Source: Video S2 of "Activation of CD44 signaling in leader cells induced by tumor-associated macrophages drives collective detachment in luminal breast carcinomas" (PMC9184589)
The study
The authors isolate primary breast cancer cells (EpCAM+/CD45-) and tumour-associated macrophages (TAMs; EpCAM-/CD45+/F4/80+/CD206+) from MMTV-PyMT mouse mammary tumours, let them form multicellular clusters in low-attachment plates, and film the clusters in Matrigel/collagen-I gels to study how macrophages affect cluster behaviour.

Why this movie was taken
It is the co-culture condition, cancer cell clusters together with TAMs; a companion movie shows clusters without added TAMs. Transmitted light (grey) shows the clusters and gel; red is the dye Vybrant CM-DiI, used to pre-label the TAMs. Cancer cells carry no stated label. Single panel, Nikon A1 confocal live imaging. The stated period is 18 h to 36 h of culture; the methods say images were generally taken every 30 min, which does not fit 49 frames over 18 h, so the frame interval is unsure. No clock or scale bar is visible. Whether the clusters are embedded in the gel or lying on top of it is not stated for this movie.

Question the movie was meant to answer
How do the shape, extent and position of the cancer cell clusters behave over time when TAMs are present, and where is the red label?

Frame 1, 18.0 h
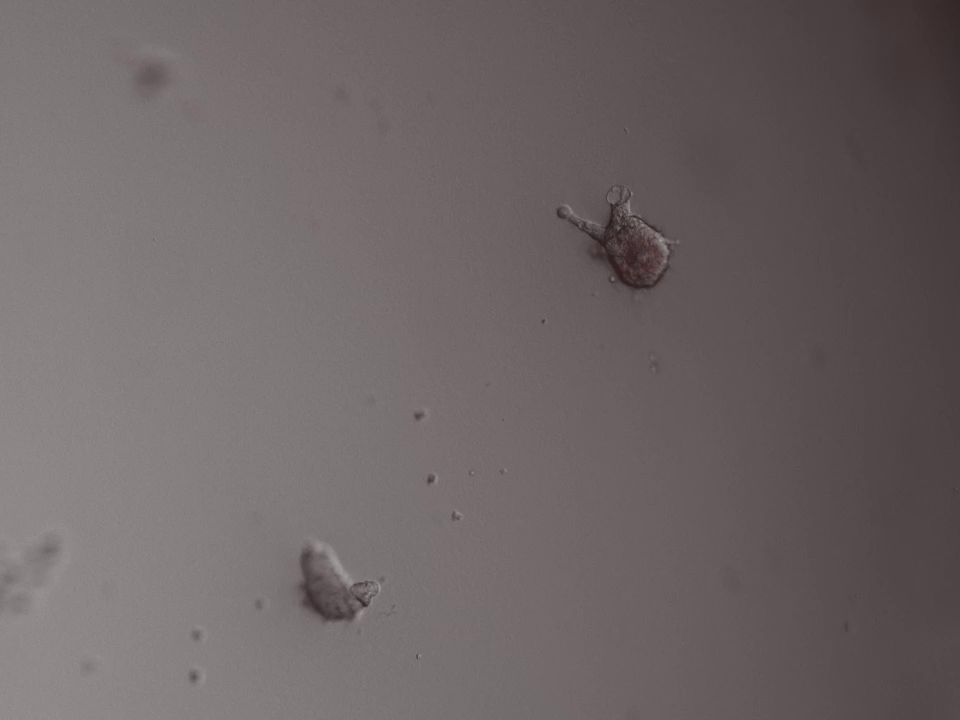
Mammary cancer cells from an MMTV-PyMT tumour, held together by epithelial cell-cell adhesion, are cultured as clusters with tumour-associated macrophages in a Matrigel/collagen-I gel. Such clusters can stay rounded under cortical tension, or send out cells that grip and pull on collagen through integrins and actomyosin and clear a path with proteases. In other mammary tumour work, macrophages promote invasion through EGF/CSF-1 exchange, proteases and matrix remodelling. The movie tests whether clusters spread, move or reshape with macrophages present, and whether the CM-DiI-labelled macrophages sit inside, at the edge or apart.

At 18 h the clusters have already broken symmetry. The upper one keeps a compact body but extends two stalks, each ending in a rounded, bulbous tip, plus a finer spike on the opposite side; these are probably invading cells or strands, though blebbing is possible. Its body carries the faint CM-DiI signal, so macrophages are probably incorporated there, while the stalks look largely unlabelled and may be cancer cells. The lower cluster is elongated with one rounded side lobe and little evident label. The clusters are far apart, with only a few small single cells or fragments between them. The dye can pass on in debris, so label alone does not prove an intact macrophage.

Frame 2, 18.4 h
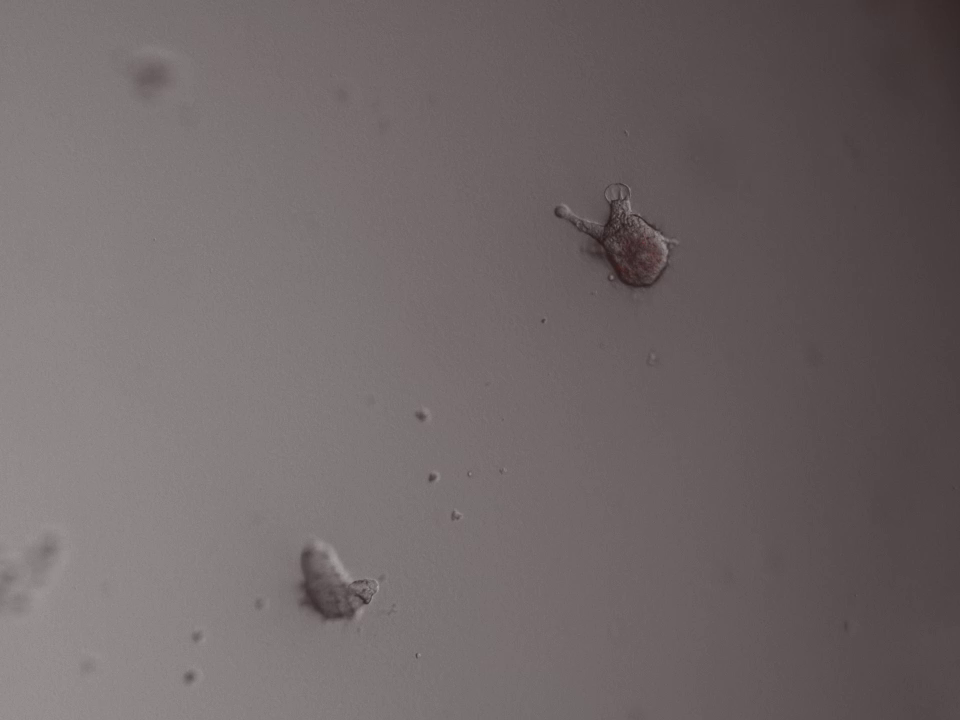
Both clusters hold their architecture over this interval, so any spreading is slow compared with half an hour. The upper cluster keeps its compact body and both stalks at nearly the same length. Ordinary blebs usually swell and retract within minutes, so this persistence favours multi-minute, cytoskeleton-supported protrusions or cell strands over simple blebbing for the stalks themselves. The broader stalk's tip now looks rounder and clearer, with fine internal lines; it could be a swollen cell end or a bleb sitting on a stable stalk, but a slight focus shift could also sharpen it.

The lower cluster's side lobe has become a little more angular and less rounded, perhaps as its cells adjust their cortical tension or their grip on the matrix, while the main body stays put. The CM-DiI signal remains in the upper cluster's body and has not visibly entered the stalks, so there is still no sign of labelled macrophages leading them.

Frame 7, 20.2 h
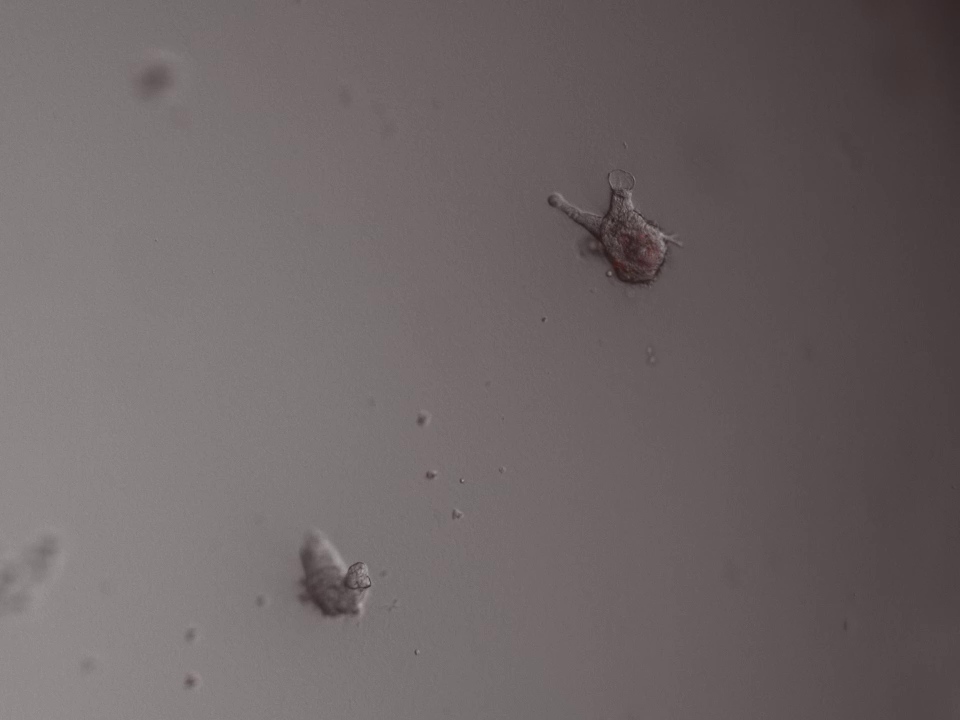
The upper cluster slowly lengthens its protrusions while its body becomes more angular at nearly constant width. Both stalk tips now lie farther from the body, and the broad stalk's neck is longer beneath its clear, rounded cap. This gradual gain over nearly two hours suggests active extension, probably actin-driven pushing or cells moving from the body into the stalks. The cap has kept its rounded form throughout, so a rapidly cycling bleb is unlikely, though a stable swelling remains possible.

The clusters are probably also pulling on the gel: small particles beyond the slender stalk and around the lower cluster creep a little toward the clusters, while one far from both stays still. MMTV-PyMT organoids in collagen draw embedded beads inward in the same way (PMC11161601).

In the lower cluster, the side lobe swings progressively from pointing outward to lying more alongside the elongated body, and looks multi-lobed. Its cells are probably shifting their adhesions or contracting on one side, while the main body barely shifts: reshaping without migration.

The CM-DiI signal remains patchy in the upper body, with no clear label in either stalk tip. None of the scattered small cells or fragments joins a cluster.

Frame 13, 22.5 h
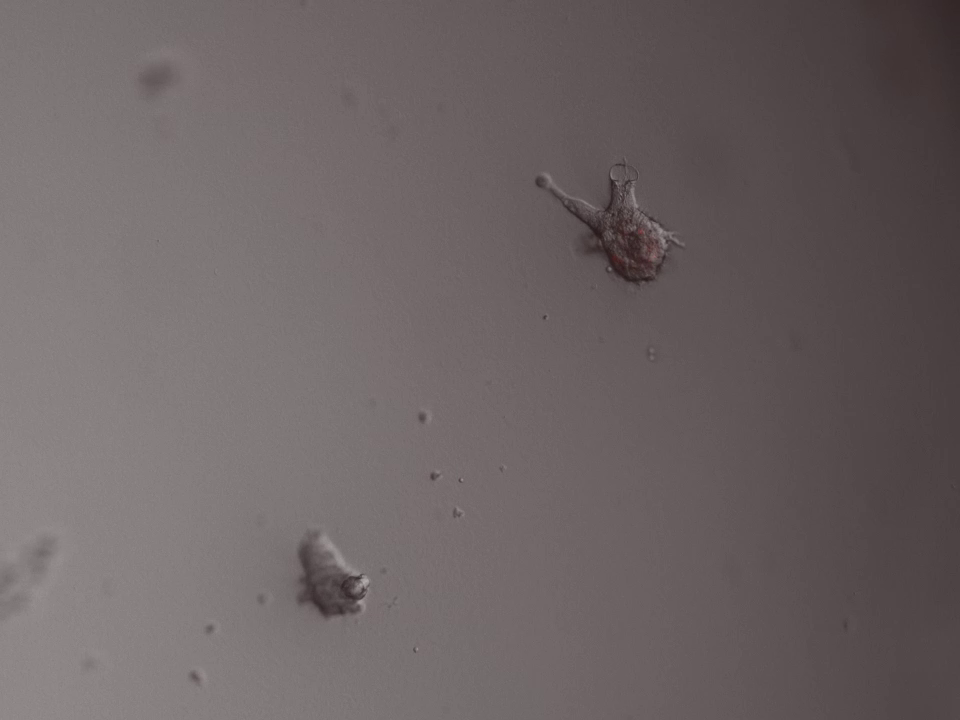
The upper cluster keeps investing in its protrusions while its body stays anchored. The slender stalk lengthens by roughly a third over the interval, thinning toward a still-rounded tip, which fits sustained cytoskeletal extension, possibly with a leading cell drawing out the strand behind it. Gel particles ahead of this stalk keep creeping toward it, so it probably pulls on the matrix as it grows. The broad stalk gains less; its end has squared off into two corners beneath the clear cap, perhaps because its edges bear more tension or adhesion than its centre. One CM-DiI spot in the body grows brighter, but none is evident along the growing stalk, so labelled macrophages still do not appear to lead it.

In the lower cluster, the side lobe steadily folds over the body and becomes smaller and more compact in outline. The lobe stays sharp while the body behind it is blurred, so it lies at a different depth, and tilting along the viewing axis is at least as likely as contraction or reabsorption. The main body does not migrate.

One small cell beyond this cluster travels about two of its own diameters, mostly late in the interval, while its neighbours move less. That favours active crawling over field drift, but its identity is unclear.

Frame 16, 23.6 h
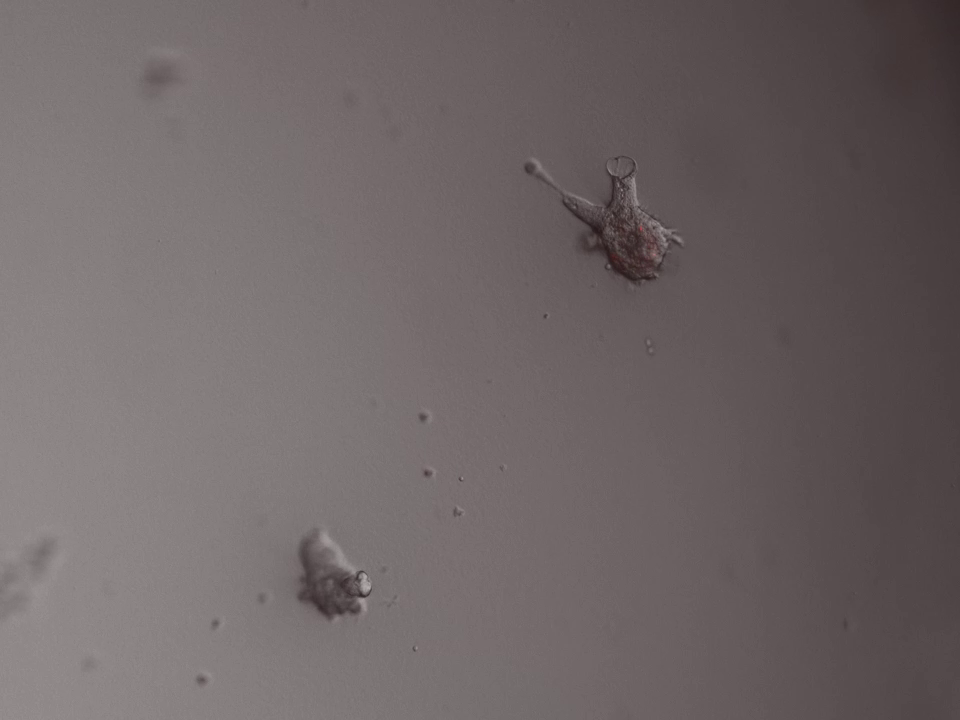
The upper cluster's slender stalk is now dividing into two parts, a thick strand rooted in the body and a thin thread carrying the small round tip. The tip barely moves at first, then advances late in the interval while the thick part stays nearly the same length, so most of the new length comes from the thread. A leading cell may be pulling ahead on a stretched tail or membrane tether, though a swollen end on one long protrusion would look similar. The tip has not detached.

The broad stalk's neck has lost its two corners and narrows smoothly into the clear cap, as if tension there has evened out.

The lower cluster's lobe is not being absorbed: it now bulges past the body's edge as a compact, clear sphere, perhaps a fluid-filled swelling or a rounded cell.

CM-DiI stays patchy within the upper body, with none evident in the advancing tip. The scattered small cells shift slightly without joining either cluster.

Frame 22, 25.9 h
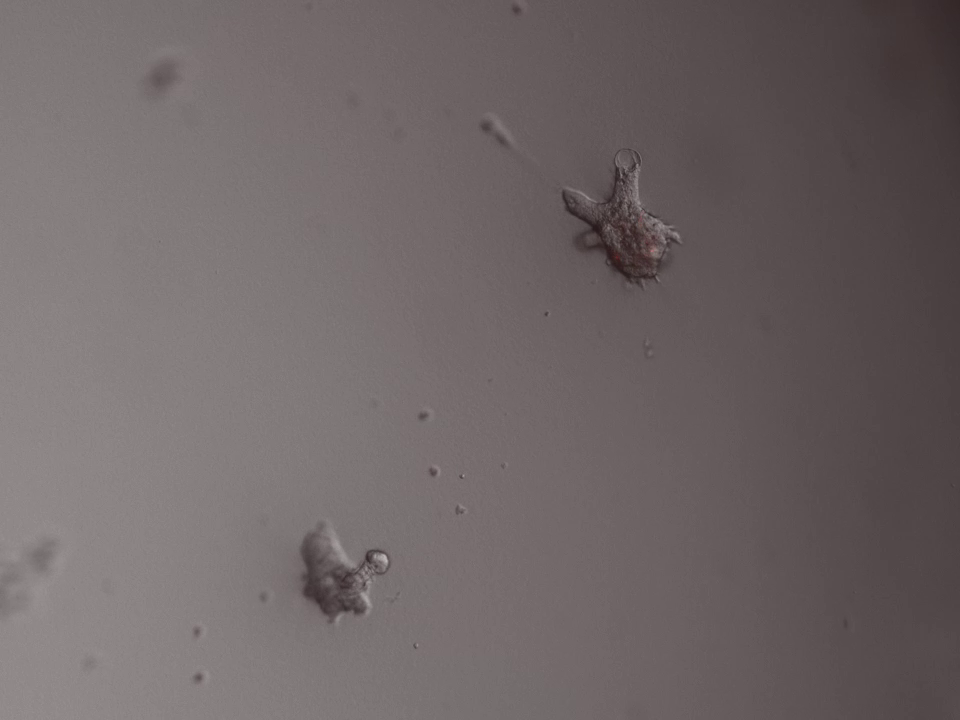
The upper cluster's leading tip now behaves like a cell pulling away from its strand. It advances slowly until about 25.1 h, then moves about three times faster just as the connection behind it thins to a faint thread, and it changes from a round knob to an elongated body with a tapered rear. The thick strand ends bluntly and barely follows. This favours a migrating leader whose rear has released, leaving a retraction fibre or membrane tether, over a swollen protrusion end, but separation is not certain.

The lower cluster's clear sphere was not just a swelling or rounded cell: it caps a new stalk that emerges clearly from about 24.8 h and resembles the upper cluster's broad stalk. Both clusters also sprout short spikes from their far margins, so protrusion is not confined to the main stalks, while their bodies stay nearly in place.

The brightest CM-DiI spot in the upper body shifts toward the root of the broad stalk and becomes drawn out by 25.9 h, perhaps a macrophage moving or stretching within the cluster, or labelled material carried by its neighbours. No label is evident in the departing tip or the new stalk, so labelled macrophages could influence this outgrowth but do not visibly lead it.

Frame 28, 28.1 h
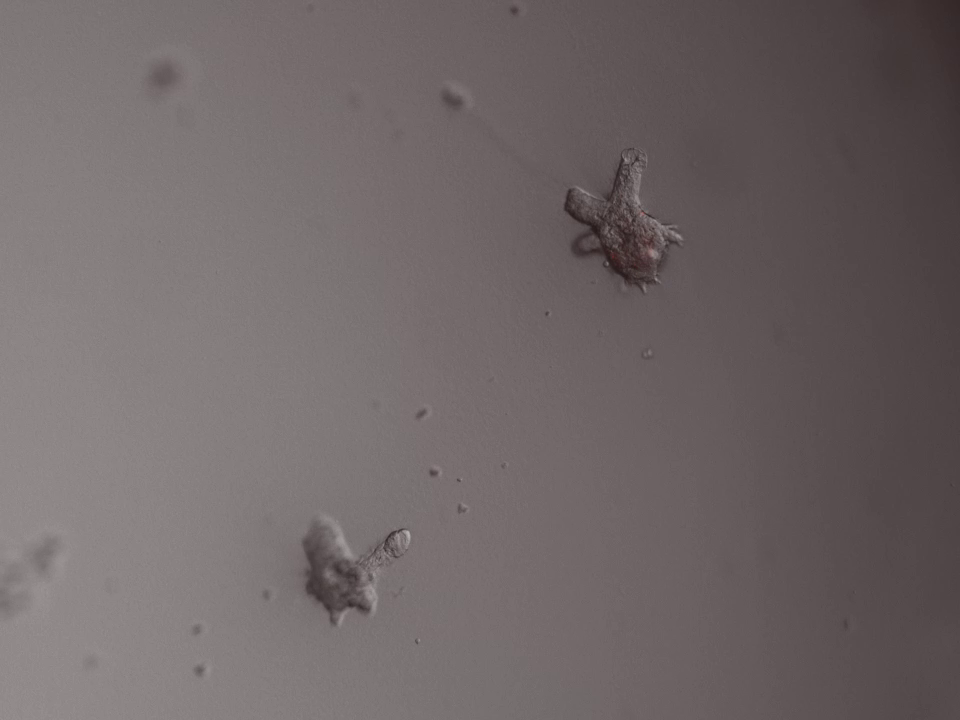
The upper cluster's leading cell keeps moving outward but loses speed, and is nearly still by 28.1 h. The gap behind it nearly doubles while the thick strand stays put, broadening and squaring off at its end. A very faint thread still runs back toward the strand, consistent with a stretched tether, a retraction fibre or a track in the matrix, so complete separation remains unproven. The cell becomes more compact as it slows, perhaps as its rear retracts or its grip weakens.

In the lower cluster, the new stalk lengthens clearly, fastest between about 26.2 and 27.0 h, as its spherical cap becomes an oval with internal lines. The upper broad stalk's cap narrows too, but its tip barely advances: textured stalk material comes to occupy the position of the clear cap. Cells or cytoplasm may be moving into these swellings, so they look less like fixed structures than I suggested.

Both bodies remain anchored. The brightest CM-DiI spot has reached the upper body's margin beside the broad stalk's root, about a fifth of the body's width from where it lay at 23.6 h. A labelled macrophage may thus be repositioning next to an outgrowth, but no label visibly enters the leader or stalk tips.

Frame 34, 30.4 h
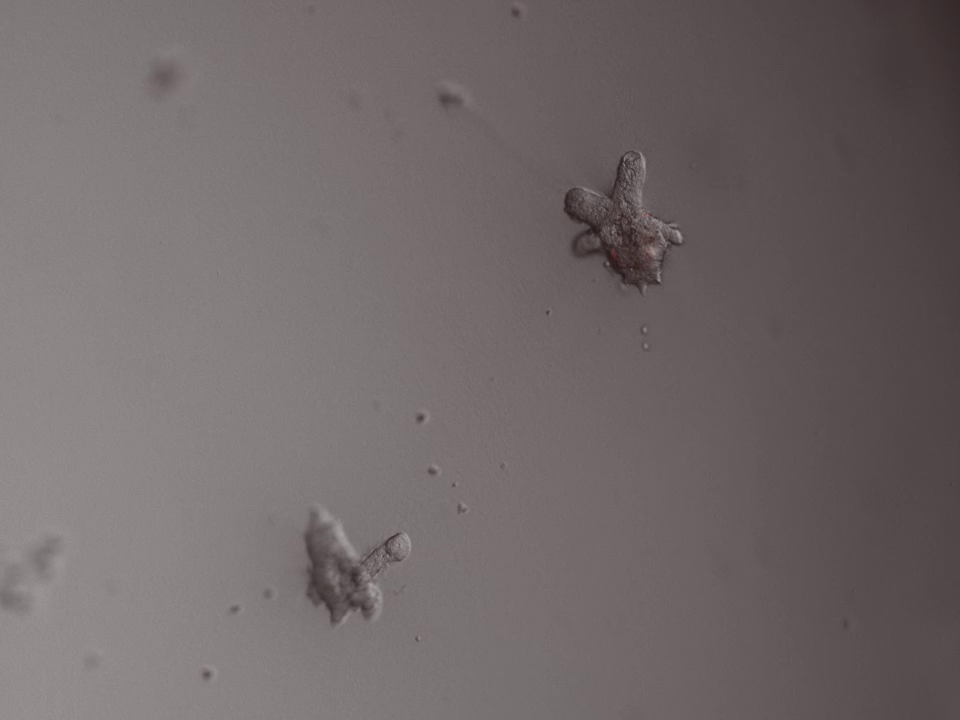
The upper cluster's leading cell has stalled: it stays almost the same distance from the thick strand and stretches sideways, so it is probably still probing the matrix or changing its grip without net traction. The faint thread behind it persists; a restraining tether or denser gel could explain the stop.

Both clusters now reshape more than they lengthen. The thick strand's squared end rounds into a broad lobe, and the broad stalk's clear cap gives way to textured material while its tip holds position, supporting cells or cytoplasm filling the swelling. The lower cluster's new stalk has stopped extending and its oval cap rounds up, suggesting less stretch, while the body's far end tapers outward slightly.

A small single cell near the lower cluster travels about four diameters toward it, slowing after about 29.6 h. Its neighbour moves far less, favouring crawling, but it shows no clear CM-DiI and makes no contact. The dye remains patchy in the upper body.

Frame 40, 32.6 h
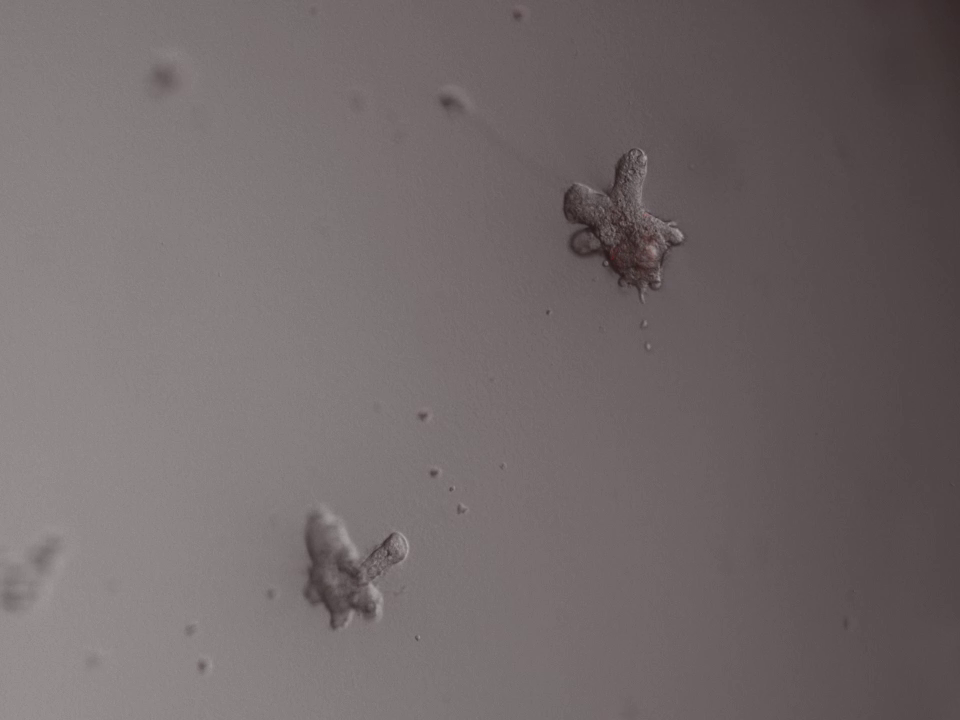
Both clusters now fill out and reshape existing protrusions instead of lengthening them. In the lower cluster's stalk, the neck thickens and textured material reaches closer to the tip, so the round cap blends into a nearly even-width strand of unchanged length. The upper broad stalk went through the same sequence earlier, which strengthens the idea that cells or cytoplasm move into a clear swelling after it forms. The upper cluster's thick strand broadens at its end, a clear swelling beside its base becomes rounder, and the opposite margin carries a slightly longer spike, so surface activity continues around an anchored body.

The leading cell remains stalled and draws in its sideways stretch, with the faint track still behind it, perhaps because it lacks net traction.

The small single cell near the lower cluster reverses, moving away by about four diameters, mostly after 31.1 h while its neighbour shifts little. That argues against steady attraction to the cluster. CM-DiI stays in the upper body, with none evident in the stalk tips.

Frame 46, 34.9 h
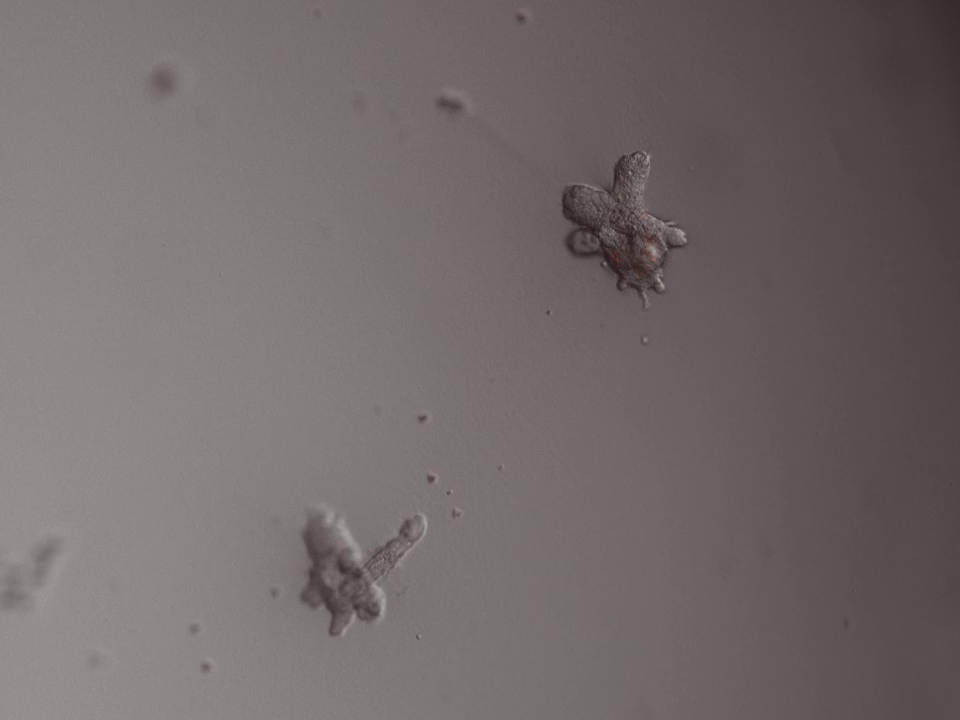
The lower cluster's stalk resumes extending after its pause, which supports a cycle in which a swelling fills with material before the stalk advances. Until about 34.1 h its tip mainly becomes more textured; a constriction then appears behind it, and by 34.9 h the stalk is roughly 40% longer and slimmer, with a small rounded end. The tip has probably regained traction or protrusive force, drawing cells behind it into a narrower file, much as in the upper cluster before its leader pulled away, but here the tip remains attached.

Small cells or fragments on both sides of this cluster shift slightly toward it. One beside the upper cluster and one far from both hold still, so this is local and probably reflects the stalk and body pulling the gel inward.

The upper cluster stays anchored with its main strands little changed. The longest spike on its lower margin becomes longer and thicker-ended between 34.5 and 34.9 h, just as the nearer of two small particles ahead of it disappears. The spike may have captured it, though overlap in depth would look alike. The clear swelling beside the body's base acquires internal texture, perhaps by filling, while the separated leader remains stalled, stretching sideways again. CM-DiI stays patchy in the upper body, with none evident in the advancing stalk.

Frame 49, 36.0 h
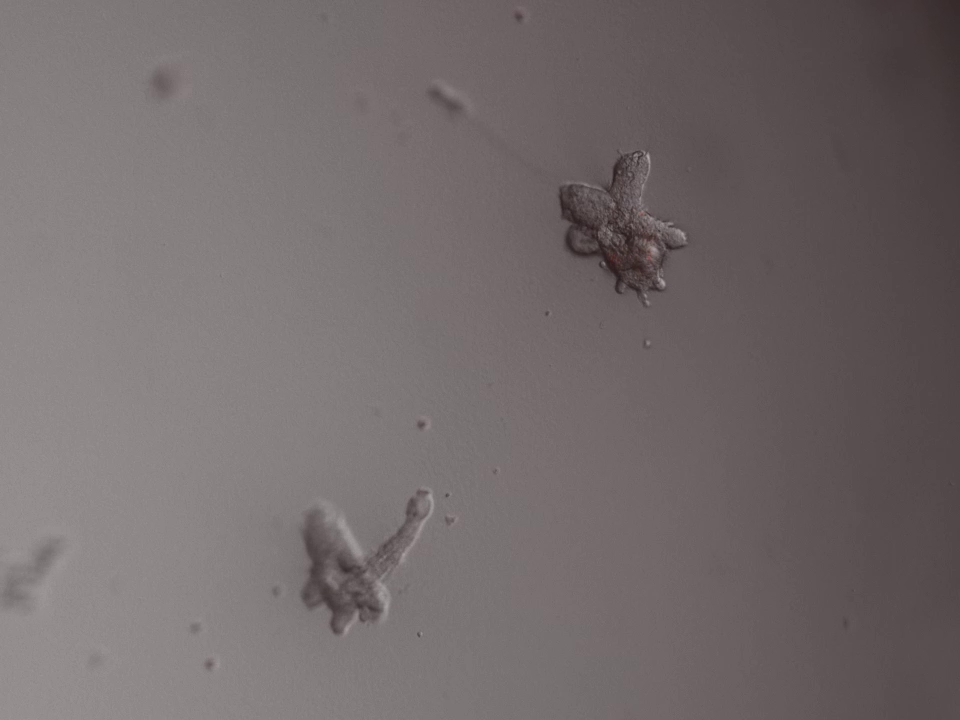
The lower cluster's stalk is still invading, probably with an actin-driven, adhesive tip that draws the cells behind it into a slender strand. It lengthens steadily by about a quarter, and by 35.6 h its rounded tip meets a small cell or fragment; by 36.0 h the two look joined and the tip's end is blunter. This object carries CM-DiI near the detection limit, so it may be a stray macrophage or labelled debris. It also moved toward the tip. Its neighbours, and less so particles across the cluster, shift inward too, while a particle beside the upper cluster stays still, which strengthens the case for gel traction. Adhesion or uptake is possible, but overlap in depth isn't excluded.

The upper cluster's leader realigns along its faint track, its front reaching outward while its rear holds, perhaps regaining polarity. The swelling beside the body's base keeps its internal texture, and granular material now lines the side facing the thick strand, which fits gradual filling or overlap by the strand.

At 36 h both bodies remain anchored, and CM-DiI stays in the upper body, not evidently in the strands. The outgrowth occurs with macrophages present, but this movie alone cannot show they cause it.

